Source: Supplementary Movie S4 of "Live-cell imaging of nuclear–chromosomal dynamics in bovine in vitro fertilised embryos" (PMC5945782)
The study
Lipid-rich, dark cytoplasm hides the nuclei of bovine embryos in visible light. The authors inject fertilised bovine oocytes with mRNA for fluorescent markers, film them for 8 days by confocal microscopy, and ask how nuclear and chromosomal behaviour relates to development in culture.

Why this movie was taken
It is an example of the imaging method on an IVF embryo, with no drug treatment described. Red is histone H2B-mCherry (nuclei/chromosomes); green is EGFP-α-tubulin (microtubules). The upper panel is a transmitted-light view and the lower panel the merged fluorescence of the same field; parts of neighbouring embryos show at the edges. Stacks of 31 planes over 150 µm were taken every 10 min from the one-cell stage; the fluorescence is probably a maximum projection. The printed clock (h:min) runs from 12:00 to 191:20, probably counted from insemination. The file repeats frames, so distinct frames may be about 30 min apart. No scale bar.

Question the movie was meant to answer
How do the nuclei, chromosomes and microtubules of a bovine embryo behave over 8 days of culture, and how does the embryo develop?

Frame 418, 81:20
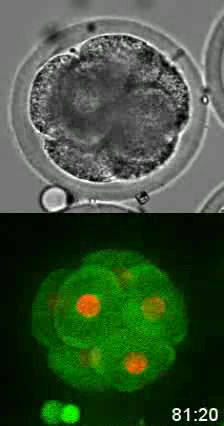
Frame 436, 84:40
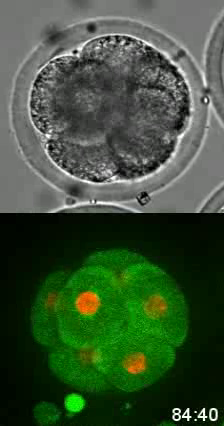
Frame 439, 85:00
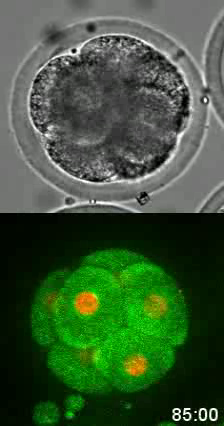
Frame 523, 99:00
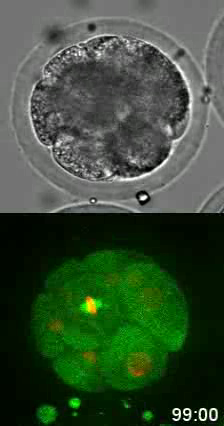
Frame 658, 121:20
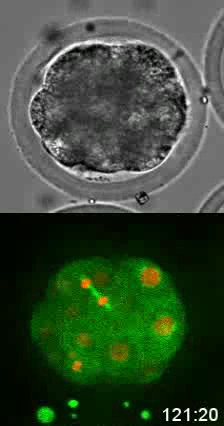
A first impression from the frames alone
The delayed blastomere's nucleus swells and dims before its late mitosis. Seen: this nucleus is bright after birth (53:00), becomes progressively fainter, and by 104:00 is clearly wider than at 94:00 and wider than the nearest cell's nucleus was shortly before its metaphase at 98:40. It then enters mitosis at about 107:00. Inference: a prolonged G2 with continued nuclear import would enlarge the nucleus and dilute H2B-mCherry; extra DNA replication is another possibility. A change in depth or overlying cytoplasm could explain dimming but less easily the larger outline. This may be an early sign of the abnormal state that precedes loss of cells on that side.

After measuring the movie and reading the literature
Late-dividing cow embryo cell: swelling is shared
In an eight-cell cow embryo the last of six visible cells to divide has a nucleus that swells beforehand, but all six do, including its promptly dividing sister, and its fading reverses before division, so neither change marks it as abnormal.

First, what could not be tested: there are no z-stacks, no replication or G2 marker, and only one delayed cell. Causes therefore remain inferred.

During the long pause at about the eight-cell stage, one cell of this bovine embryo, at upper right, divides last of six visible. It and its sister are born at one anaphase, and the sister condenses its chromosomes 6 h 40 min earlier. The first reader saw its nucleus fade and swell, and suspected dilution in a prolonged G2, extra DNA replication, or an early abnormal state.

The swelling is there: radius 11.9 px 12-8 h before division and 13.55 px in the last 1.5 h. Dimming and blurring a bright nucleus did not enlarge its fitted radius.

It is shared. Late nuclei are wider in 6 of 6 cells, by 5% in the nearest bright neighbour, 12% in the delayed cell and 17% in its sister, and in 7 of 7 tracked nuclei of the next generation; three of the six are noisy. In Movie S2, 3 of 3 widened; in drug-treated S3, one of two did and one did not. Whether this is a late step or steady growth is less clear: the late rise beats every earlier window in 4 of 6, but not in the delayed cell or the bright neighbour, and the delayed cell's daughters show only ongoing growth. What remains special is a final radius 8% above the next largest, about a quarter more volume, well short of a doubling. The cell and both daughters divide in two. A larger cell could explain this, since nuclei follow cell size in mouse, but this is untested.

The dimming has another origin. Summed red falls from about 59,000 to 15,000 units, then recovers to 63,000 while the nucleus is largest. Dilution cannot remove and restore total signal. The lowest values coincide with cell rearrangement, whole-picture dimming and compression blocks, and the paper's own XZ view shows nuclei fading along z. Against a purely optical view, the bright neighbour, the sister and 7 of 7 daughters lose peak brightness as they widen, so mild dilution may be general; the delayed cell is the exception.

The paper mentions a longer Gap 2 but measures no nuclear size in its four figures, text or supplement. The nearest result is that prophase nuclei of cultured cells are larger than interphase ones. What is left as new is a modest bovine time course; nothing here links delay, swelling and later cell loss.

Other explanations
(a) Prolonged G2 import dilutes H2B-mCherry. For: R's cycle is about 55.7 h against 49 h in its sister; UL, BR and 7 of 7 daughters lose amplitude as they widen. Against: R gains amplitude (45 to 101) and summed signal while widening. As the cause of R's dimming 0.07; as a contributor to its slightly greater size 0.3. No G2 marker, so untested.
(b) Extra DNA replication. For: largest nucleus, and its two daughters also have the largest nuclei (10.4, 11.0 px). Against: only about 27% more volume than UL, not about 100%; one division into two, and both daughters divide into two. Red at mitosis is saturated, so DNA content is untested. 0.03.
(c) R is a larger blastomere. For: nucleus size follows cell size in mouse (PMC4913252) and the excess is inherited. Against: cell volume not measurable in a projection. 0.4 for the 8% excess.
(d) Compression or focus artefact for the larger outline. For: blocks at 521-537. Against: sharp outline, 13.1-13.7 px at 549-567; attenuation plus blur does not enlarge UL. 0.05.
(e) Early sign of cells later lost on that side. For: R's descendants lie there. Against: no segregation defect seen in R or its 2 daughters, and widening is shared. Tracing to the lost cells is unresolved. 0.05.

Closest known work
PMC13434721 (opened passages), nearest: nuclear volume is significantly larger in prophase than interphase in cultured cells (51 v 50 cells), attributed to chromosome condensation. Same: larger nucleus just before mitosis. Differs: fixed cultured cells, not embryos, not a delayed cell.
PMC4913252 (opened passages): mouse embryo nuclei scale with cell size and stage and keep a stable diameter for most of interphase. Same: cleavage nuclei. Differs: no late rise in the passages read.
PMC5945782 (source, opened): long Gap 2, no size measurement.
PMC10338514 (abstract only): envelope fluctuations in late G2 and prophase.
Left as new: only the time course in bovine blastomeres, from three embryos, one of them drug-treated.

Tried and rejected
Faintness or blur bias: rejected. Half-maximum area: same trend in R, 11.5 to 13.1 px equivalent radius. Late step against earlier windows: passed in 4 of 6 8-cell nuclei, failed in R and UL; in R's daughters no different from ongoing growth. Endoreplication: unlikely on volume and two-way division. Cycle length against final size in six cells: not used, BL, L, T too noisy. Mitotic H2B totals as DNA content: not used, pixels saturate at 255. Tracing lost cells back to R: unresolved. S3 nucleus a: discarded, merged track. Not possible here: 3D volume, depth correction, G2 or replication marker, cell volume.

